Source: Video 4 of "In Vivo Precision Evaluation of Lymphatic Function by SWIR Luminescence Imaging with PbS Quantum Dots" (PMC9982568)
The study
The authors inject a luminescent tracer into the skin of anaesthetised male Sprague-Dawley rats and film lymphatic vessels of the tail and hind limb in shortwave infrared light, comparing lead sulfide quantum dots (PbS Qdots) with the clinical dye indocyanine green (ICG), in normal rats and in a tail lymphedema model.

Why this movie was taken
It belongs to the part on the normal hind limb, where Videos 3 and 4 are cited together for the PbS Qdots group. The caption gives no details, so it is unsure whether this is the dorsal or ventral side, and ICG as the tracer cannot be fully excluded. Single greyscale panel; brightness is tracer luminescence (808 nm excitation, 1,250 nm long-pass filter, InGaAs camera). The rat's outline is hardly visible and nothing is labelled. Frame interval, time after injection and scale are not given.

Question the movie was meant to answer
Where does the tracer signal lie in the hind limb, and how does it change over time and along the lymphatic vessels?

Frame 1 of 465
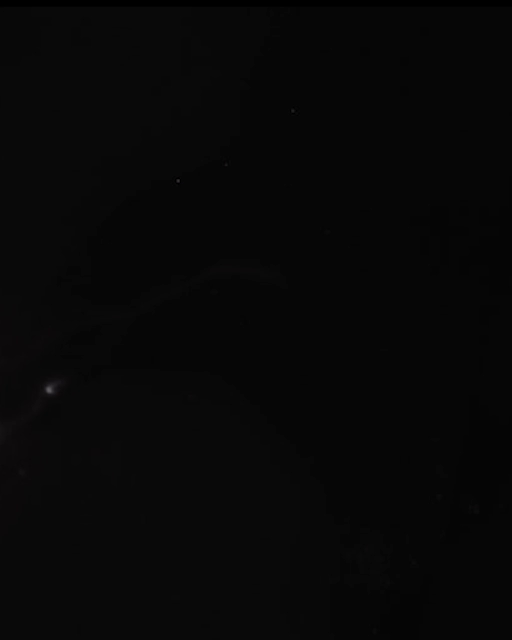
The system is the lymphatic drainage of a rat's hind limb. Blind-ended initial lymphatics in the skin take up interstitial fluid, protein and particles through flap-like gaps between their endothelial cells, then pass this lymph to collecting vessels. Collectors are divided by one-way valves into lymphangions, whose muscular walls contract and push lymph from the paw toward, in rats generally, the popliteal and inguinal nodes. A tracer injected into the skin, probably PbS quantum dots here, is carried passively, so its luminescence reports where labelled lymph lies, not the vessel wall itself. The experiment asks which routes fill and whether lymph advances steadily or in contraction-driven packets.

At this moment almost none of the limb's lymphatic network contains detectable tracer. Signal is concentrated in one small focus with a short tail, and a faint, curved strand joins it to the edge of the field, as expected of a collector carrying a little labelled lymph. The focus could be a filled lymphangion, a vessel turning closer to the skin, a small node or part of the injection depot; one frame cannot separate these. A fainter, longer band beyond it may be the limb's outline or a second vessel. Flow direction is still unknown.

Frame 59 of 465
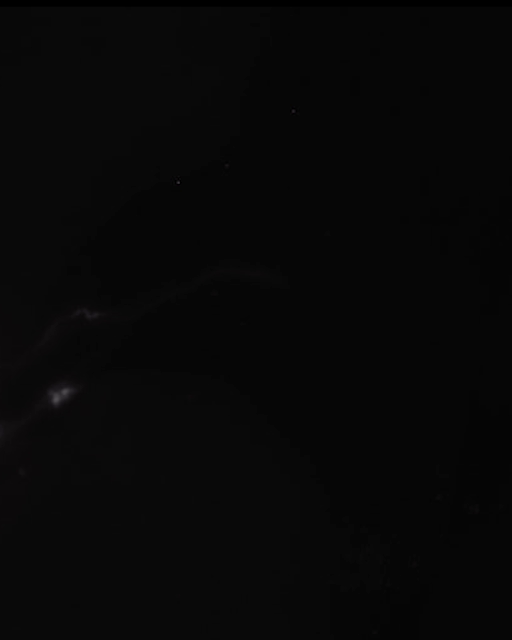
A second drainage route is now carrying labelled lymph, while tracer spreads through the first focus. Beside the first strand, a faint vessel appears from the field edge inward, and the tracer then reaches and extends along a kinked segment at its far end. Both routes gain signal away from that edge, so lymph probably enters there, with the injected skin beyond it.

The original focus has widened step by step from one spot into a cluster of about three lobes. A depot diffusing through tissue would blur more evenly, so the tracer is probably entering separate channels: a coiled or branching collector, or the sinuses of a small node. The kinks in the second vessel would fit a slack, winding collector.

Both fill gradually, with no separate packet seen travelling, so contraction-driven transport is not yet shown. The longer faint band barely changes and only meets the new vessel near its tip, which makes a limb contour or skin fold more likely than a filling collector.

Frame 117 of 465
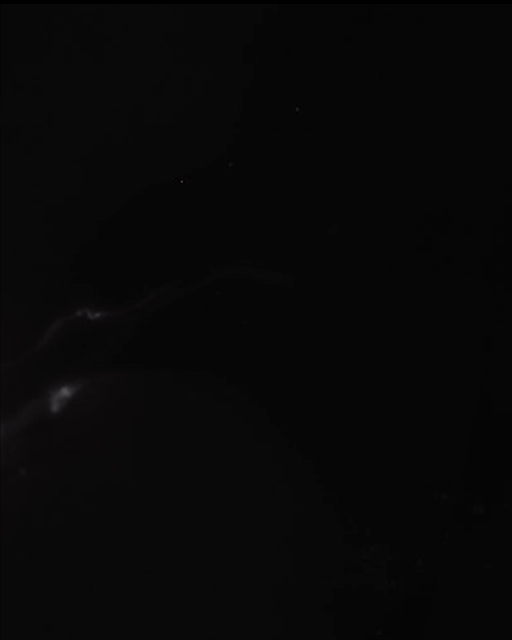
Labelled lymph is filling the space between the lobes of the original focus and probably moving on through it. The separate spots merge stepwise into one bent band. Its lower arm lengthens, while the strongest signal ends up in the lobe away from the entering strand. Tracer spreading through connected lumens, either a coiled collector or nodal sinuses, would explain this better than an isolated depot. A very faint extension beyond the focus may be an outlet. The supplying strand looks broader and more diffuse, either from more labelled lymph or from light scattered by overlying tissue.

The second vessel also gains signal along its approach and its kinked segment, which keeps its shape. Tracer now extends past the kinks as a fine new line that runs beside the long faint band and separately from it. The collector is therefore filling along its own course, while the band, which was there from the start and does not brighten, is more likely a limb contour or skin fold than the collector's continuation. Filling remains gradual, with no travelling packet or repeated emptying to show lymphangion pumping.

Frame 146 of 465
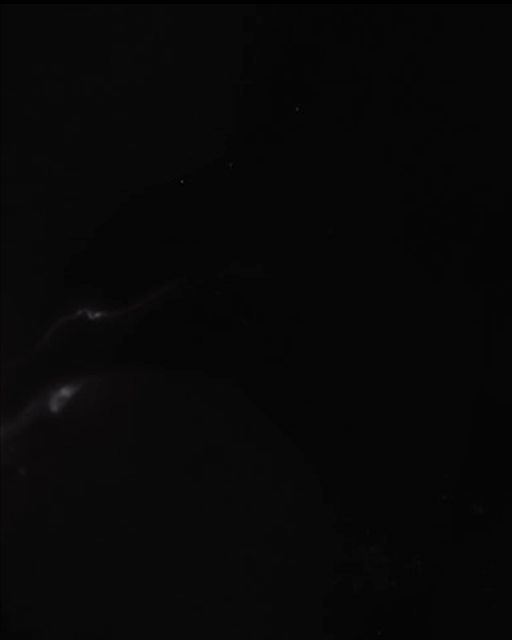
The second collector appears to send a packet of labelled lymph onward at the end of this interval, the first seen in this movie. The small upstream part of the kinked segment brightens to a peak at about frame 144, the main kinks brighten just after it, and the approach next to them starts to dim as they do. Tracer leaving one stretch as the next gains it fits a lymphangion ejecting its contents away from the field edge, with valves limiting backflow. The passage has only begun, and pressure on the injected skin out of view could also drive lymph forward.

The new line beyond the kinks is more distinct, supporting a continuous collector. The long faint band beside it fades and looks broken while the collector brightens, so the two are probably different structures; signal this faint is also easily lost to video compression.

The first focus is still taking in a little labelled lymph and now looks like one connected, bean-shaped structure. Signal curves along the side facing the supplying strand, joining the lower tip to the strongest upper lobe, with a dimmer middle. That slightly favours a small node, probably filling first along its subcapsular sinus, where afferent lymph enters in nodes generally, though a looped collector would look similar. The supplying strand is a little clearer, so delivery seems to continue, with no packet visible in it.

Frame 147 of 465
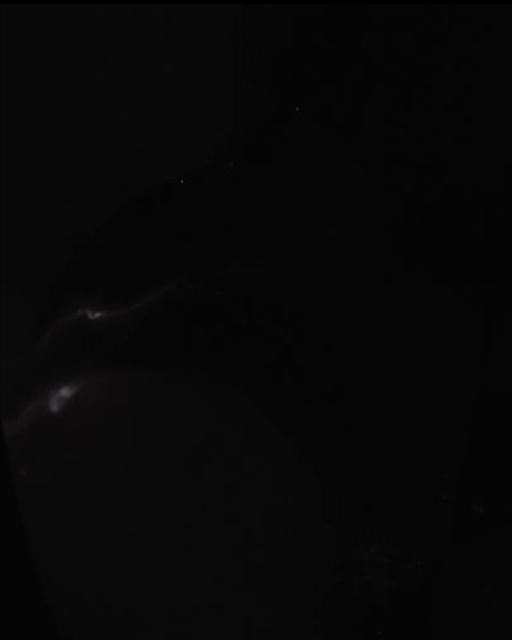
The second collector is still partway through passing its packet. Over this single frame the approach next to the kinks dims a little further while the stretch just beyond them gains slightly and the kinks themselves stay bright, continuing the forward shift that began a few frames earlier. The bean-shaped focus keeps its strong upper lobe, lower tip and dimmer middle, so labelled lymph is still held there.

The loss of signal where the supplying strand enters the field is not emptying. A straight, dark edge abruptly cuts across it and the neighbouring tissue, so an opaque object, probably a cover or a hand-held tool, is blocking light there. A contracting lymphangion would instead clear along its own length, as the second collector's approach is doing farther in. Some of the approach's loss is shading too, but its dimming began before the edge came into view.

Brightness of the strand near this edge can no longer report lymph delivery. Haze in the tissue falls and the strand farther in dims slightly as the object arrives, so part of the strand's diffuse glow was probably scatter, which weakens my reading of continued delivery. The object's arrival also leaves outside pressure as a possible cause of the packet.

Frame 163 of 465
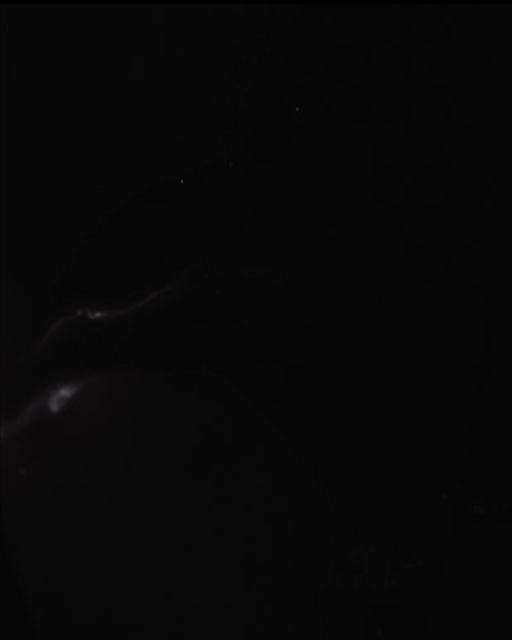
The second collector completes its packet and refills behind it. The approach beside the kinks is at its dimmest early in the interval, down to roughly half its earlier signal, then gains again. The kinked segment gives up its extra signal and separates into a small upstream spot and a shorter main one, while the stretch just past the kinks and then the vessel farther on step up and stay brighter. Emptying, forward transfer and refilling in one stretch is what a lymphangion with competent valves would do, and each gain beyond the kinks is kept, so lymph does not visibly fall back. One cycle does not show a rhythm, and the object's visit leaves outside pressure as an alternative.

The bean-shaped focus barely changes, so it retains its tracer over this interval, as either a node or a looped collector could.

The object partly withdraws and the supplying strand reappears at the field edge, confirming that it had been shaded. Farther in, the strand and the surrounding haze stay dim almost to the end, while a dark margin remains below. This is not yet a fair test of how much of the strand's glow is stray light, because the injected skin itself remains out of view.

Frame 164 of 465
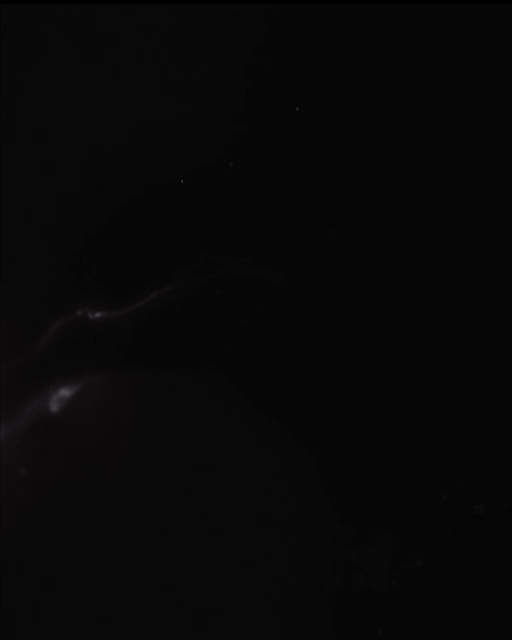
The lymphatics show no clear redistribution of tracer over this single frame. Both collectors keep their courses, and the second vessel's kinked segment still holds a small upstream spot and a stronger main one, so the uneven filling left by the packet persists.

The supplying strand brightens at the field edge and a little farther in, but I would not read this as a pulse of lymph. Haze in the unlabelled tissue, the faint skin spot below the strand and the dim background all brighten at the same moment, and the last dark margin in the tissue below the strand disappears. The opaque object has just cleared the field, letting light from the bright tissue beyond it spread again. A contracting lymphangion would act locally and pass tracer to its neighbour. Part of the strand's diffuse glow is therefore scattered light rather than lymph in its lumen.

The focus's curved outline with a dimmer middle survives this change of light, still compatible with either nodal sinuses or a looped collector.

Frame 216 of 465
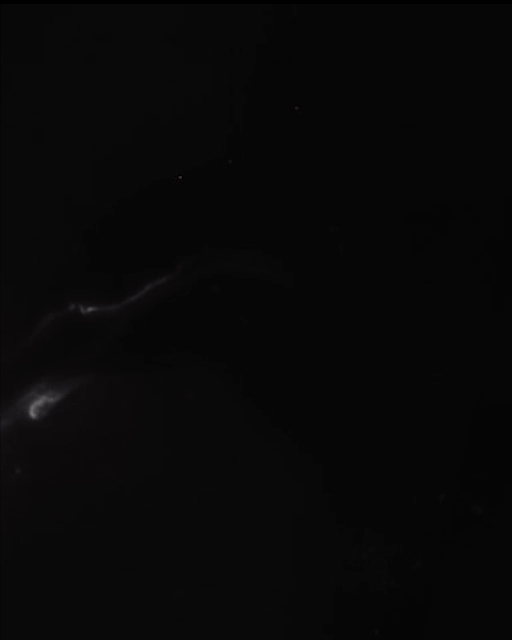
The second collector passes another packet of labelled lymph away from the field edge. Its approach brightens at about frame 190, the small upstream spot flares at 197 and the kinks at 200, while the approach dims behind them and the stretch beyond the kinks steps up and keeps its gain. The spot's two flares are 53 frames apart, and no opaque object is in view this time. Repeated ejection and refilling favours lymphangion pumping, although the tissue rocks slightly during this passage, so handling out of view cannot be excluded.

The first focus changes in two phases. Its signal first spreads slowly into a smoother band down the lower arm. Then the tissue abruptly shifts, carrying the focus toward the field edge, and a narrow, bright hook appears inside a diffuse glow. The second collector is displaced about half as far, so the tissue has deformed or turned, perhaps through limb movement or handling out of view. The hook was probably revealed by a new angle or thinner overlying tissue, rather than by sudden filling.

Its thin, winding course now makes a looped collector at least as likely as the node I slightly favoured, though a nodal subcapsular sinus could also look curved.

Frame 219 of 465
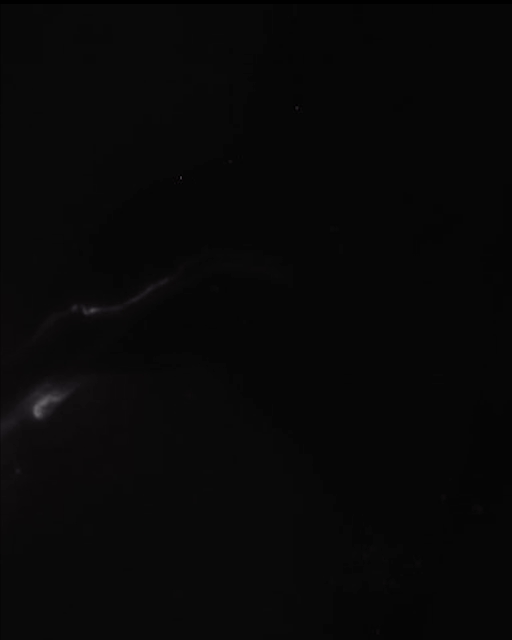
The limb tissue is moving back, away from the field edge, and carries its labelled lymphatics with it; there is no clear new filling. Little changes at first, then the hook and the second collector's kinked segment shift together, with the hook moving about twice as far as the kinks. Peristaltic pumping in one vessel would not displace two separate routes at once, so limb relaxation, breathing or handling out of view is more likely, and the unequal shifts mean that the tissue is deforming as it moves.

As it moves, the hook becomes broader and softer, and the supplying strand looks wider near the field edge. A lymphangion could dilate as it fills, but widening that coincides with displacement is better explained by a changed angle or depth of overlying tissue, or by motion blur. This supports my earlier view that tissue position, not sudden filling, revealed the narrow hook.

The hook keeps its curved course, so tracer remains in the same lumen, which could still belong to a looped collector or a nodal sinus. The second collector also keeps its kinks and onward stretch, with no packet advancing.

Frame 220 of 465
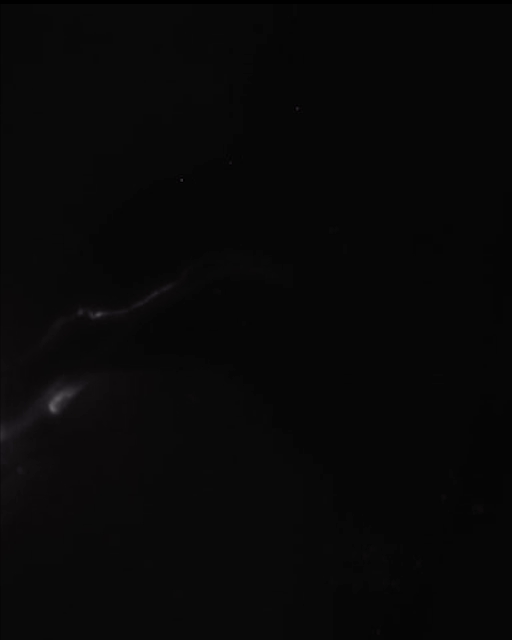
The limb tissue keeps recoiling away from the field edge and now visibly deforms, while its lymphatics hold their labelled lymph. The hook travels more than twice as far as the second collector. It also moves toward that collector, whose kinks shift a little the opposite way, so the tissue between the two routes narrows. The tissue is turning or being squeezed, not just sliding. A faint spot near the hook, if it lies on the skin, hardly moves, so the hooked lumen probably slides beneath the skin.

More of the supplying strand has come into view, with a brighter patch at the field edge. That could be labelled lymph arriving, but it appears with the movement, so a filled upstream stretch has probably been carried in. The hook looks shorter and more compact, as a change of angle would make it; contraction cannot be inferred. The second collector keeps its kinks and onward filling, with no packet advancing.

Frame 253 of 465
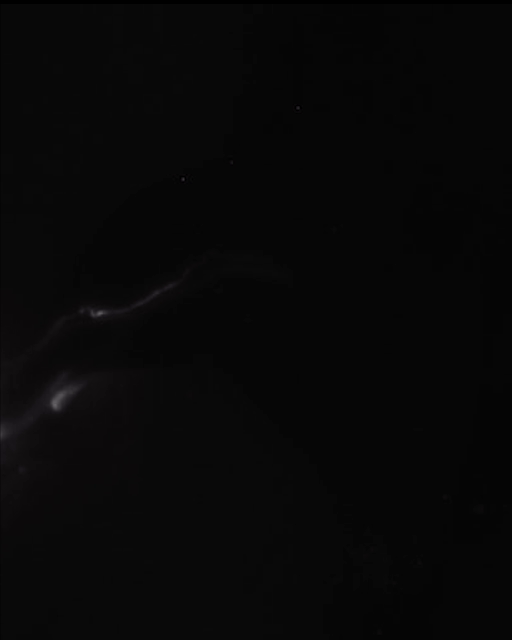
The limb tissue has come to rest, and in this still tissue the second collector passes a third packet of labelled lymph. The approach is bright early in the interval, then dims as the small upstream spot flares at about frame 231; the kinks brighten just after it and the stretch beyond gains signal. The packet comes 34 frames after the last, with no object in view and several frames after the tissue stopped moving. A lymphangion emptying forward and refilling is now the simpler explanation, though the earlier movement may have primed the vessel.

The focus makes one last small shift toward the second collector early on, then stays put. Its hook settles into a softer comma shape, probably because of the new angle, though slow spread of tracer within the lumen could add to this.

A faint second arm becomes visible as the tissue settles, on the side facing the second collector and roughly in line with the supplying strand, and then changes little. Its appearance with the movement suggests that the new angle revealed it. The strand may therefore run past the hook or fork beside it, which favours branching or looped collectors over a node, without excluding a node. The bright patch at the field edge persists in still tissue, so it is a lasting labelled stretch, not a passing bolus.

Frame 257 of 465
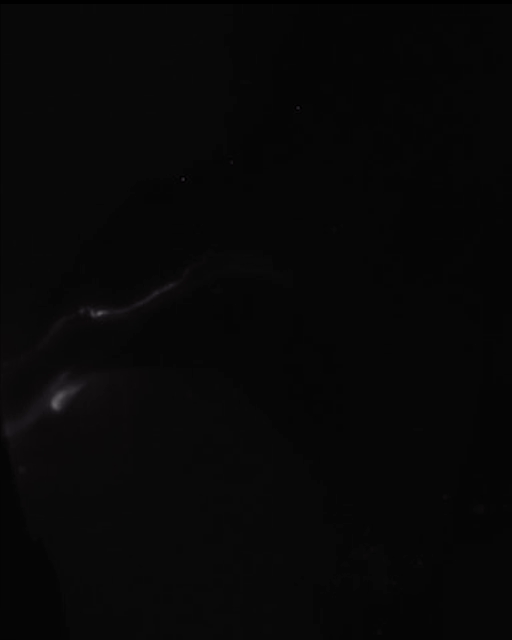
The lymphatics show no clear redistribution of tracer. The comma-shaped focus, its faint second arm and the second collector's kinks all keep their positions and signal, so both routes still hold their labelled lymph in resting tissue.

The bright patch where the supplying strand enters the field is lost, but this is not a lymphangion emptying. A dark, oblique edge comes in beside the tissue within a frame or two and covers that corner, so an opaque object, probably a tool, hand or cover like the earlier one, is blocking light there. The focus does not shift, so the object is not visibly pressing on or pulling this part of the limb.

The haze just below the strand also weakens, so some of it was probably light scattered from the patch or from tissue beyond the field. The strand farther in loses a smaller share of its signal. Some of its glow is therefore scattered too, but most has a local source: labelled lymph in or around the vessel. The second collector's far course is too faint over so few frames to show transport.

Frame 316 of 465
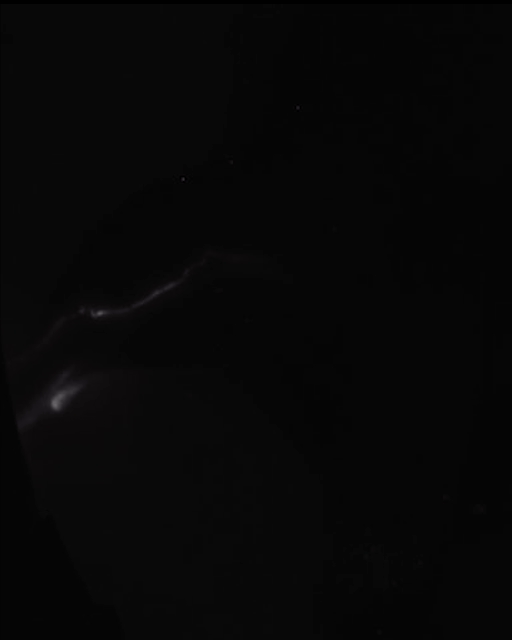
The second collector passes a fourth packet of labelled lymph, in resting tissue. The approach beside the kinks abruptly dims at about frame 283 just as the small upstream spot flares, the kinks peak about four frames later, and the next bend and faint far course step up and stay brighter while the approach refills. The outermost approach does not brighten beforehand, so this lymph seems to come from the stretch next to the kinks. That is expected of a lymphangion emptying itself, and less of fluid pressed in from the skin. It comes 52 frames after the previous packet. The opaque object is in view but hardly moves at that moment, so a push from outside is possible but not seen.

The far course now runs beyond the next bend as its own line beside the older faint band, confirming that the collector and that band are separate.

At the first focus, the faint second arm becomes longer and more distinct, while the comma-shaped part barely changes. Tracer is probably entering a branch or a continuation of the supplying strand, which again favours connected collectors over a node. The object creeps further in and then backs off slightly, hiding the strand's outermost part. Less stray light could sharpen the arm a little, but would not explain the second collector's distant gain.

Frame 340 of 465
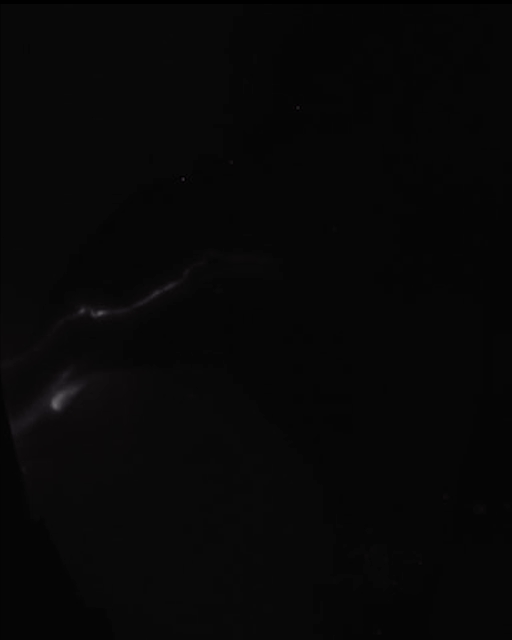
The second collector begins a fifth packet at the end of this interval. From about frame 336 the small upstream spot brightens strongly over several frames while the approach beside the kinks dims. This is the same order as before and comes about 57 frames after the last packet, so it is lymph being passed forward from the approach rather than a compression flicker. The kinks are only starting to respond, and the far end shows no clear advance yet. The object partly withdraws just before the spot brightens, so a release or push on the skin out of view remains possible.

The comma-shaped focus keeps its position and signal while the object wobbles and partly withdraws, so its second arm does not depend on how much of the edge is covered. That supports tracer in a real branch or continuation of the supplying strand, and the tissue is not visibly being pressed or pulled.

The supplying strand and the second collector's approach can be followed further toward the field edge, but this outermost gain is uncovering rather than fresh inflow. The object had also shaded the very start of that approach, which I did not allow for when I described the collector's upstream end.

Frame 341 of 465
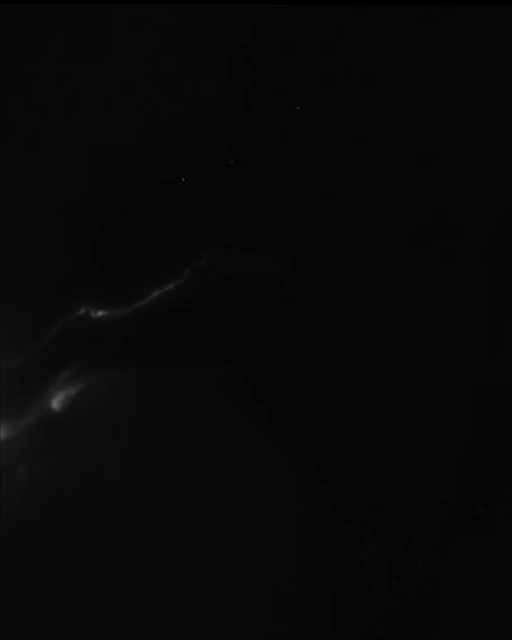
The second collector is handing its packet on: over this single frame the small upstream spot dims slightly while the kinks just beyond it gain. Lymph is still moving away from the field edge, although one frame shows only a step of the passage.

The opaque object has withdrawn and the upstream part of the drainage can be read again. The bright patch where the supplying strand enters the field returns at once, at its earlier place, while the comma-shaped focus stays put and nearly keeps its signal. Lymph refilling an emptied lymphangion would not appear in step with the uncovering, so this stretch has probably held labelled lymph throughout, supporting my view that it is lasting rather than a passing bolus.

Faint haze below the strand and some glow along the strand itself return with the patch, as expected if part of both is scattered light. The second arm stays distinct despite that light, so shading did not create its sharpness, and a labelled branch or continuation remains likely.

The second collector's approach now reaches the field edge but is still dimmer than the kinks and the stretch beyond, so its dimness is not just shading; it has also just given up lymph.

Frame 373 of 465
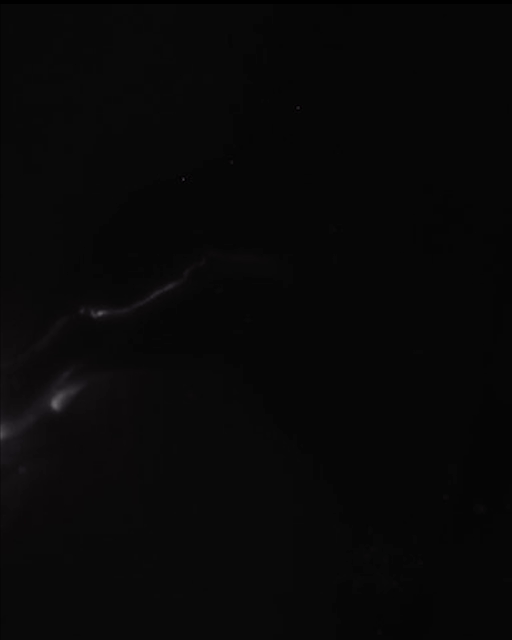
The second collector finishes passing its fifth packet early in this interval and then rests, in still, uncovered tissue. The small spot upstream of the kinks falls back within a few frames. The kinks peak at about frame 344, the stretch beyond and the next bend brighten by about 350, and the approach beside the kinks refills. Spot, kinks and farther vessel rise in order while the supply behind them empties and recovers, so the spot's brightening was lymph arriving and leaving. With five such passages about 34 to 57 frames apart, lymphangion pumping is the likeliest cause, although no wall is resolved narrowing.

For the rest of the interval the kinks slowly lose their extra signal and the approach holds steady, with no further packet. That pause is about as long as the gaps between earlier ones, so it does not show that pumping has stopped.

The comma-shaped focus, its second arm and the bright entering stretch keep their signal. Labelled lymph there is either retained or replaced about as fast as it leaves; constant brightness cannot separate the two.

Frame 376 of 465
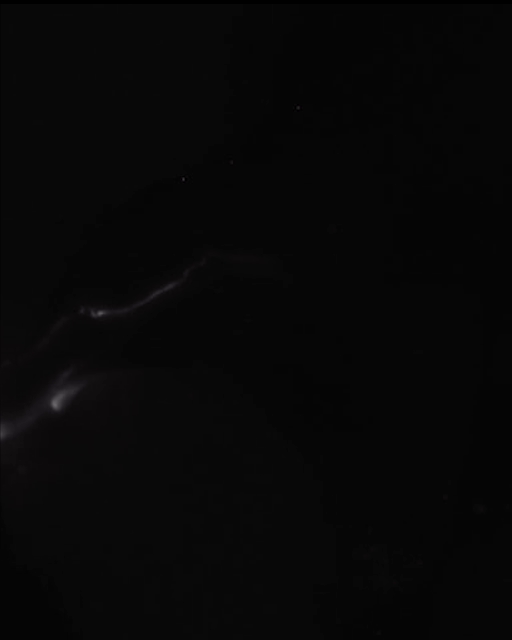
The lymphatics show no clear redistribution of labelled lymph; what falls is the diffuse light around their upstream ends. Over these few frames, the haze in the tissue below the supplying strand fades and the bright entering stretch dims, while the comma-shaped focus, its second arm and the second collector's kinks keep their place and most of their signal. A contracting lymphangion would clear its own lumen and pass tracer on, not darken tissue beside it. The opaque object is shading a bright source at or just outside the field edge, perhaps the injected skin: the light falls first, and by the end the object's dark edge just enters the tissue well below the strand.

The faint spot below the strand dims with the haze, so it is probably a skin feature lit by scattered light rather than a labelled vessel, which supports my earlier guess that it marks the skin. The second collector's approach now looks thinner and traceable to the field edge, with a tiny brighter point there. Less haze or compression could explain this, so it is not evidence of an arriving packet.

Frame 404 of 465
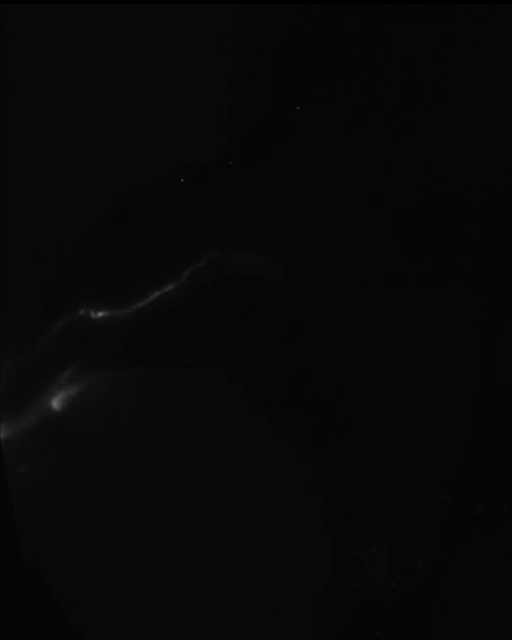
The second collector passes a sixth packet of labelled lymph, the clearest so far along its approach. A short streak lights up in the dim approach and moves toward the kinks at about frames 386 to 390; next the small upstream spot flares at 393 and the kinks at 396, and the stretch beyond and the far course brighten by about frame 401, while the approach fades back. This order, directed away from the field edge, is hard to explain by compression or a lighting change, which would affect the whole vessel at once. Unlike the fourth packet, it can be followed from well upstream.

A lymphangion contracting upstream could eject such a packet, with valves limiting backflow, and its timing, 53 frames after the last, fits the earlier rhythm. But the dark edge of the opaque object is visible beside the entering strand and shifts slightly during the passage, so pressing or massaging the injected skin out of view could also contribute. No wall narrowing is resolved to separate these.

The comma-shaped focus holds steady and its second arm gains only a little signal, gradually, so no such pulse is visible in that route.

